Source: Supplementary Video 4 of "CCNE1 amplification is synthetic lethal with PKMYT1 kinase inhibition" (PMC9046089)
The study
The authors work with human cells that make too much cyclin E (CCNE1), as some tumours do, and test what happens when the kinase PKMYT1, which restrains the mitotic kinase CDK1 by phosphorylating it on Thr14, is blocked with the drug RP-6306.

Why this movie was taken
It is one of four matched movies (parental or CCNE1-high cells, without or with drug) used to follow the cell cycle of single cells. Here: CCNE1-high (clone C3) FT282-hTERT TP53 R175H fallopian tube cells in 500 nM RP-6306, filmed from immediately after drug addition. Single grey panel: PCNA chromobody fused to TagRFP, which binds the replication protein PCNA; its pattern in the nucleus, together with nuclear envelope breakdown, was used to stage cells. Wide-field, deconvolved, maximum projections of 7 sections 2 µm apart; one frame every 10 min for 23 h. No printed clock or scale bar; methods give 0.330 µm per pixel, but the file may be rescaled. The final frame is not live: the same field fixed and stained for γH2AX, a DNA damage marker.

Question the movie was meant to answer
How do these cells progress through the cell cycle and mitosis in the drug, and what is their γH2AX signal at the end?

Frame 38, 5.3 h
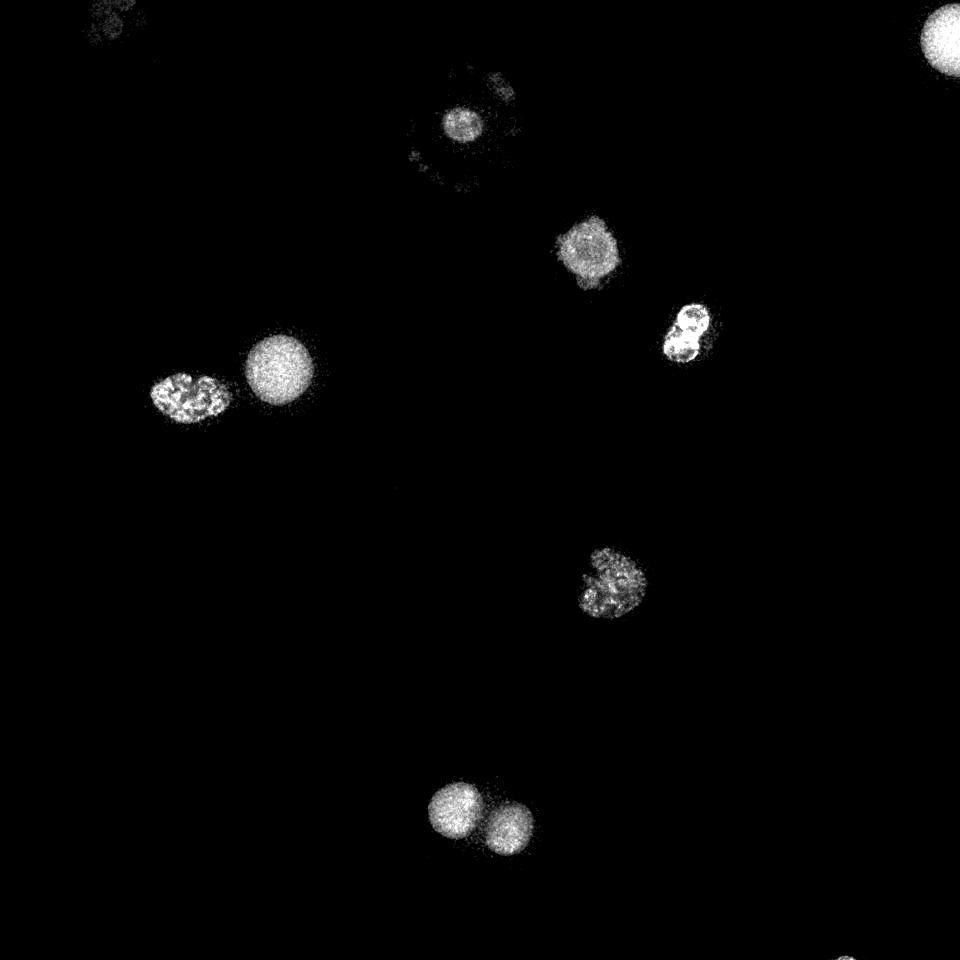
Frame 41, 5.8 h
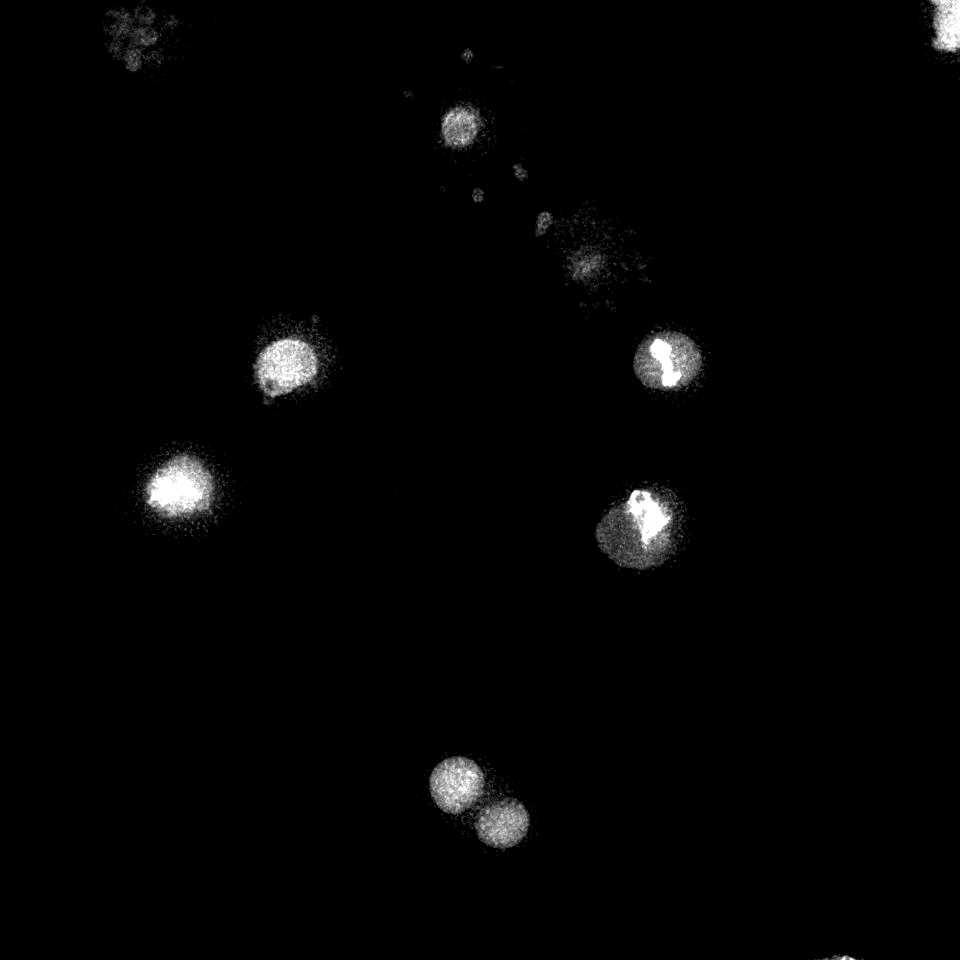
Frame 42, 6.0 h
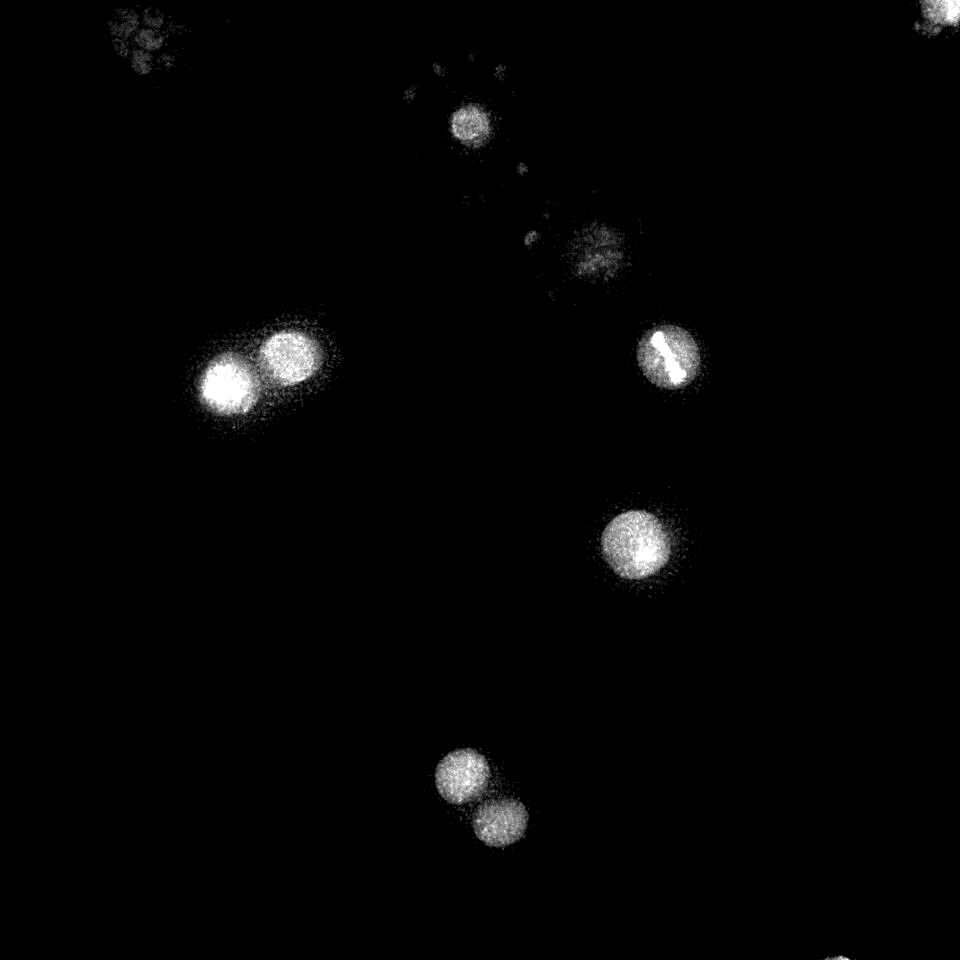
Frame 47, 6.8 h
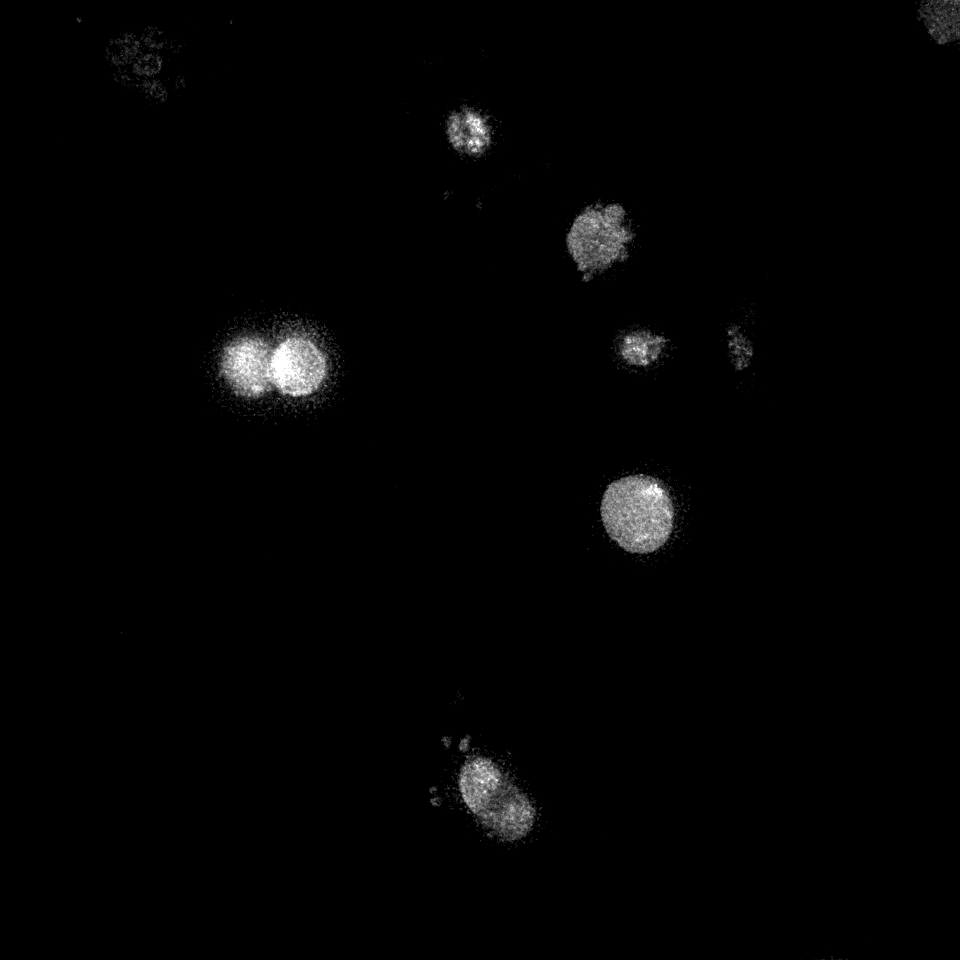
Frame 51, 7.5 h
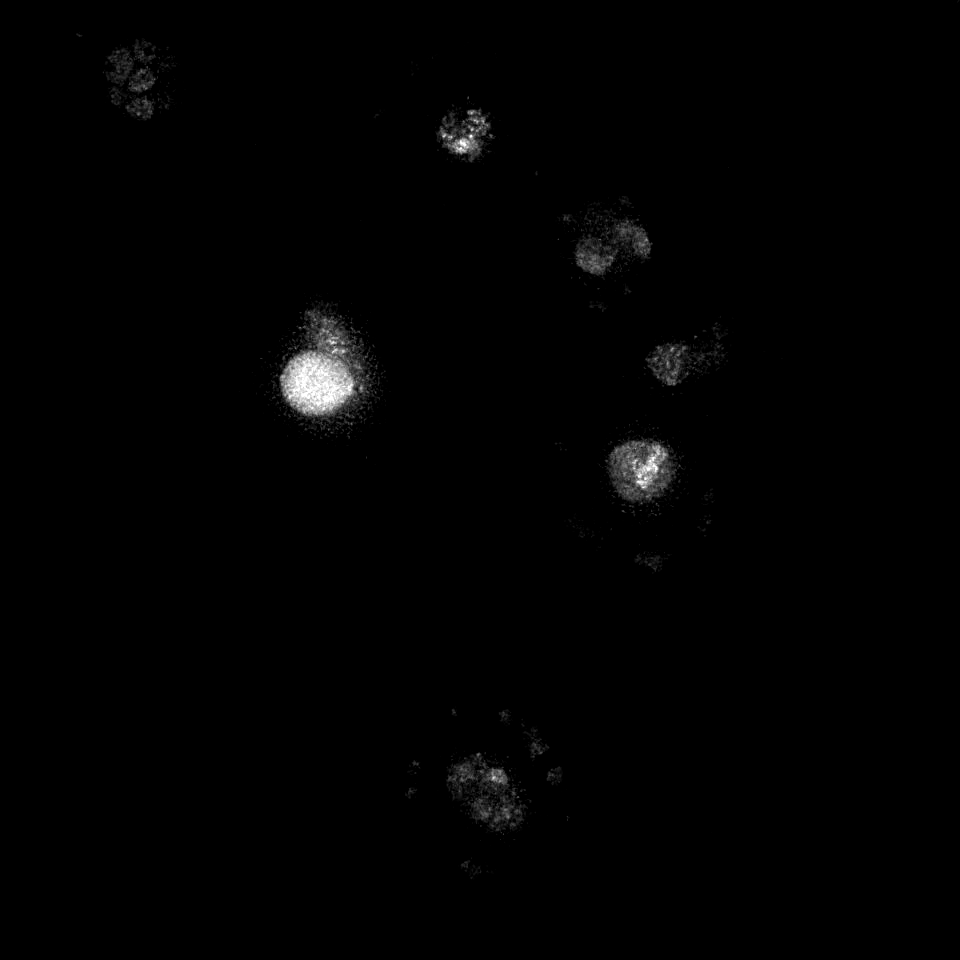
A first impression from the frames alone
One failed-mitosis cell rounds and flattens about every 100 minutes for most of a day without dividing. Seen: after its first failed mitosis this cell is round near 5.1-5.3, 6.8-7.2, 8.4-8.6, 10.4, 11.8, 13.7, 15.1-15.6, 17.0-17.6, 19.0-19.7 and again by 21.6-21.8 h. Between these times it is a dim, spread patch or speckle. The notes counted nine roundings from 5.1 to 19.5 h at a near-constant interval, and no other cell was this regular. Flat phases never show a strong, smooth nucleus. Known: mitotic rounding follows CDK1-cyclin B, and weak Wee1/Myt1 feedback makes embryonic CDK1 oscillate faster. Inference: the somatic cell may have dropped into a fast CDK1/APC-C oscillator that no longer waits for replication. A Rho/myosin contraction oscillator with CDK1 constant is the main rival. I know of no standard description of this in CCNE1-high human cells.

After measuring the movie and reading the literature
One drug-treated cell repeatedly rounds up like clockwork
One of seven tracked cyclin-E-rich cells given a PKMYT1 blocker rounded and flattened about every 100 minutes, ten times in a row without dividing; its mitotic engine may be switching on and off, a toggling the paper already reports, but nothing in the movie measures that engine.

What cannot be tested comes first. This movie has one channel, a PCNA chromobody, so it holds no readout of CDK1, cyclin B, chromatin or contractility; and there is no second movie of CCNE1-high cells in drug. The cause is therefore open and the regular rhythm rests on one cell.

What is seen is strong. After a failed mitosis, one cell rounded and respread ten more times. At 10 min per frame the first eight intervals average 100 min with SD 12; the ninth is 140 min. A second, backward track returned the same ten onsets. Brightness, texture and outline all repeat at lag 10 frames. By the same lag-10 measure, 1 of 7 tracked cells in this movie is rhythmic (0.75; others at most 0.14), and 0 of 34 de-duplicated tracks in the three control movies (at most 0.26), though those tracks are not all independent. Neighbours do re-enter mitosis-like states, but hours apart.

The preferred reading, about 65%, is repeated aborted mitosis driven by CDK1 and the APC/C. Early round phases resemble mitosis: the disc has about the diameter of this cell's first mitosis and signal spread to the edge without a nuclear step. Against it, early discs are slightly rougher than control mitoses, and from frame 66 bright chromobody foci remain in the round phase. Those later cycles may be partial mitoses, or contractions with little CDK1 change. A test of whether the same foci carry over from flat to round did not separate from its null. A spread cell is also dim by geometry alone. A Rho/myosin rhythm, about 25%, is not excluded.

The kind of behaviour is known. The source paper says CCNE1-high cells in this drug "toggled between mitotic and interphase" and plots one to six envelope breakdowns and single-cell timelines. CDK1AF HeLa daughters show repeated cyclin B1 oscillations (PMC3315497). What remains unreported, as far as I could find, is the near-constant 100-min interval over ten bouts; the paper's timelines show at most about five irregular ones. I score it as a new case of a known kind. More treated cells with the same period, followed by a CDK1 reporter, would raise it; a rhythm that ROCK inhibition stops while CDK1 stays flat would refute the CDK1 reading. The cell is missing from its place in the final gammaH2AX image, so its fate is unknown.

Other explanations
1. Rho/myosin contraction rhythm with CDK1 steady, about 25%. For: blebbing; bright foci in late round phases; a spread cell looks dim by geometry alone, so brightness does not prove envelope breakdown. Against: it starts after a failed mitosis; absent from 34 control tracks; round phases of 40-80 min overlap normal mitotic time (near 40-50 min, ED Fig. 5i). Not excluded.

2. Mixed: early cycles mitotic, later ones partial or only cortical. About a third of the 65% above. For: early discs smoother than late ones. Against: the period does not change at the switch.

3. Dying cell, about 5%. For: blebbing; nothing at its place after fixing. Against: it re-spreads and rounds ten times.

4. Artefact (focus, frozen or spliced frames, cell swap), under 5%. Six neighbours do not pulse with it; successive frames always differ; two independent tracks agree.

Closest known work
Nearest: PMC9046089 (source; passages and figures opened). Same cells, drug and toggling. Left as new: only the regular 100-min interval and the ten bouts, in one cell.

PMC3315497 (passages opened): HeLa cells with CDK1AF; daughters oscillate between interphase-like and M-like states with cyclin B1-YFP oscillations, and its discussion cites repeated envelope breakdown and reformation. About 3 oscillations per 16 h in siRNA controls and about 5 after Mad2 knockdown; another DMSO set had a median of 5.6 cycles (duration not shown in the passage). Same: somatic cells lacking CDK1 inhibitory phosphorylation cycle repeatedly. Differs: mutant CDK1 not drug; daughters of completed divisions; cyclin B measured; roughly 3-5 h per cycle by my division.

PMC10262308 (keyword search inside the paper): WEE1 plus PKMYT1 inhibition; no match for repeated or oscillating mitosis.

PMC3921120 (abstract only): shifting Wee1/Myt1-Cdc25 balance shortens the CDK1 period in Xenopus embryos.

PMC6756125 (abstract opening only): premature Cdk1 activation in mouse.

The source's reference 35 could not be opened; the one id tried was from memory.

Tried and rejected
A check (watershed detector) printed nothing; replaced by a check. The strict smooth-disc detector found 12 control bouts at separate places but only 1 of this cell's 10 re-roundings, because its later discs carry foci; so it cannot be used as a negative test.

The onset counter also fails as a test: on automated tracks it gives 5-12 onsets in main-movie neighbours and up to 12 in controls, from migration, division and tracking loss. Only regular spacing (lag 10) separates the focal cell.

The lag-5 peaks of the bottom and right cells are edges of slow decay; their lags 20-30 are negative. Whole-field pulsing or focus drift: rejected, neighbours not in step. Foci carry-over test: undecided. gammaH2AX endpoint: cell not found.

